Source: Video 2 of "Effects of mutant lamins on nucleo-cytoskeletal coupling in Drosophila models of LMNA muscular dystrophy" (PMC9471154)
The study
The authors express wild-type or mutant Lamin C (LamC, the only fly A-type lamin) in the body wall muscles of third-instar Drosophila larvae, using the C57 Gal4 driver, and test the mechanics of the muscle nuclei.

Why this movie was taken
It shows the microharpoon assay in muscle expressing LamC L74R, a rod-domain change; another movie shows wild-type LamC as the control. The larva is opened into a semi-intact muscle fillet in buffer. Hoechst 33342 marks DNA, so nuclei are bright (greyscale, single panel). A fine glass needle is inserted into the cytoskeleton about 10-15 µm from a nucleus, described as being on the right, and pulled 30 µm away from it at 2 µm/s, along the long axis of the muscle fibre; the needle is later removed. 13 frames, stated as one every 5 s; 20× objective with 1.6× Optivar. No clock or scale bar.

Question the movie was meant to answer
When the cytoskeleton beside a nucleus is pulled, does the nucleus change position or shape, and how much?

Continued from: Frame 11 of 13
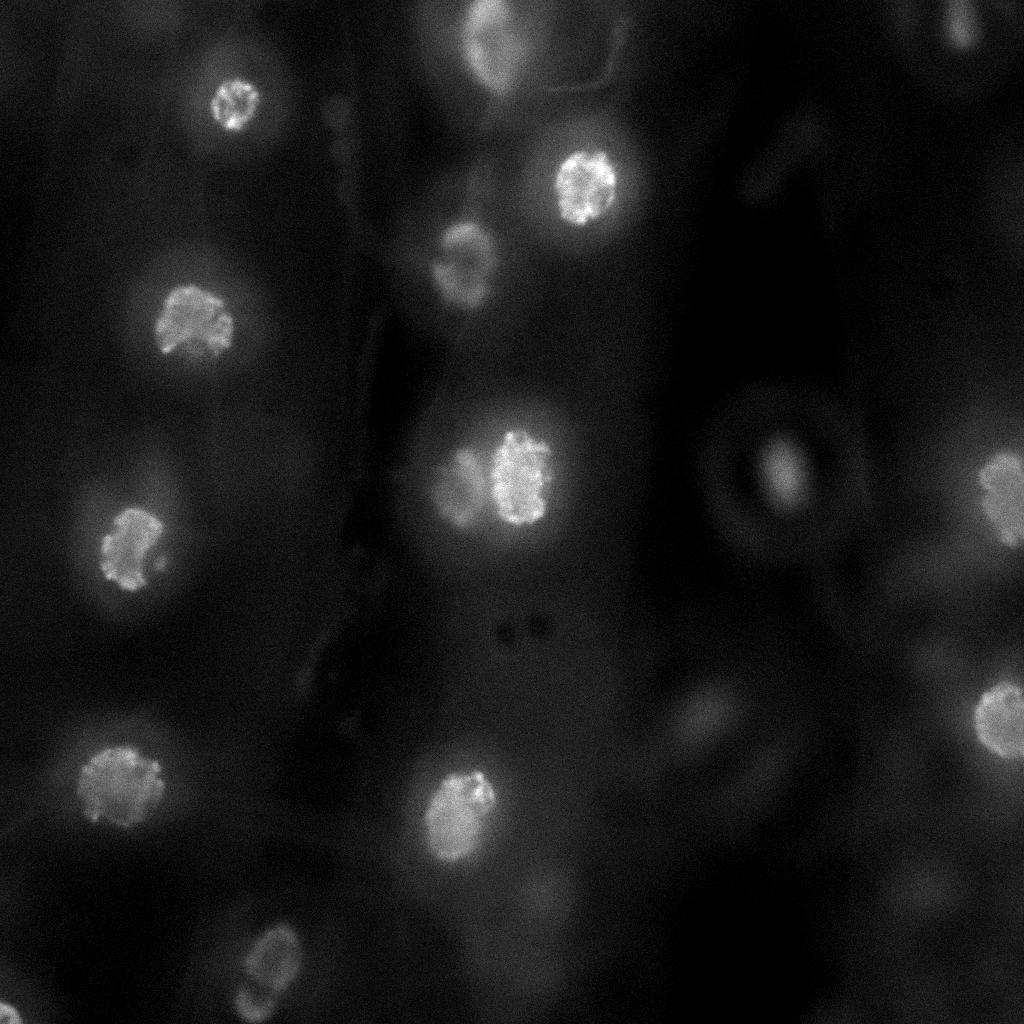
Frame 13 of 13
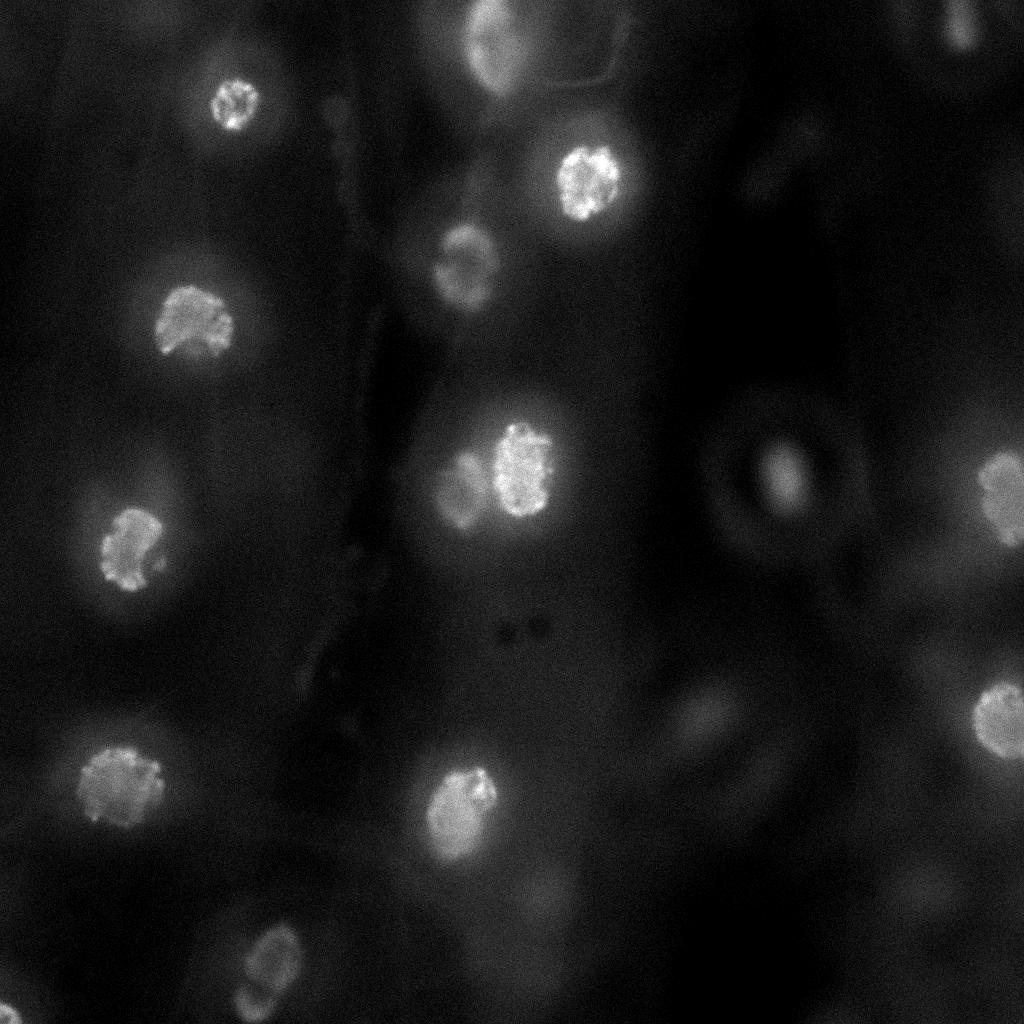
The fibre is finishing its recoil slowly, so part of the displacement left at release was delayed, viscoelastic recovery. The bright nucleus slides back by another 6% or so of its length in the first 5 s, but only 2-3% in the next. Adding this to the earlier estimates, it has recovered roughly four-fifths of its forward travel. Such slowing fits stretched sarcomeres and cytoskeleton pulling against viscous drag, though the movie ends too soon to tell whether the remainder is permanent.

The sharply focused nuclei on either side return about half as far, the neighbouring file stays still, and dim nuclei at another depth drift slightly the opposite way, so this is not whole-field motion. The target's length, width and chromatin texture hold steady: shape recovery was essentially finished by the previous frame, before position recovery.

This L74R nucleus therefore moved substantially and strained modestly, largely reversibly. Whether its coupling or stiffness is abnormal needs comparison with wild-type LamC.

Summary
Each larval muscle fibre is one multinucleate cell whose sarcomeres, actin and microtubules form a continuous elastic network. LINC complexes and lamins are known to tie its nuclei to that network. This L74R fibre was essentially at rest from 0 to 10 s, with the needle already inserted. The pull began between 10 and 15 s and ended by about 30 s. The needle travelled roughly 1.6 target-nucleus lengths, and the nearest nucleus followed by about two-thirds of its own length. It also became more slender, as the cytoplasm between them stretched, sheared or slipped. Nuclei behind and ahead of the needle in the same file moved about 60% and 40% as far as the target, while the neighbouring file barely moved. From about 30 to 45 s the held fibre stood still, so towing and restraining forces probably balanced. Release, between 45 and 50 s, gave a fast recoil, then slower creep to 60 s. Shape recovered first, and about four-fifths of the displacement was recovered by the end, by the target and by both flanking nuclei. The fibre is therefore mostly elastic with a viscous component.

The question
The nucleus changes both position and shape. Between frames 1 and 9 it moves about 40-44% as far as the needle, or roughly 12-13 µm if the needle travelled the stated 30 µm. It lengthens by about 12% and narrows by about 17%, raising its length-to-width ratio from about 1.7 to 2.3. Frames 4-7 show the pull, 9-10 the hold, and 11-13 the recovery of shape and most of the displacement. The movie answers clearly for movement and partly for strain: the narrowing is more than stretching alone should give at constant volume, so sideways squeezing, roll or a depth change probably adds to it. In the companion wild-type LamC movie, the one pulled nucleus follows the needle about as far (roughly 40%) but lengthens by about 9% and narrows only by roughly 5%. That fits a softer L74R nucleus with transmission of displacement preserved, but one nucleus of each kind, starting from different shapes, cannot establish it.

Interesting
The nucleus behind the target narrows by about 8% and lengthens by about 4%, then largely recovers its width (frames 1, 9, 13). Fibre tension may deform nuclei without direct pulling by the needle. Confidence is low to moderate because it might have rotated. Z-stacks during the hold, with and without Msp300, would test this.

After release, the pulled file's nuclei sit sideways by roughly 2-3 µm, toward the needle shaft, while the neighbouring file does not (frames 9, 13). The luciferase-RNAi control shows a similar jump when its needle leaves, so needle withdrawal is the likely cause, not L74R. Whether it locally damages the myofibrils is unknown; labelled Z-discs and longer recordings would show.

Several unpulled nuclei carry deep DNA-poor notches, one with a separate-looking chromatin fragment beside it, and these persist throughout (frames 1-13). They could be nucleoli displacing chromatin or envelope defects caused by L74R. Other rod-domain LamC changes make larval myonuclei lobulated (PMC8536974), and the few sharply focused nuclei in the wild-type movie are rounder, with only a shallow indentation in the pulled one. I am sure of the notches but not their cause. Fibrillarin and LamC staining in mutant and wild-type muscle would distinguish these.

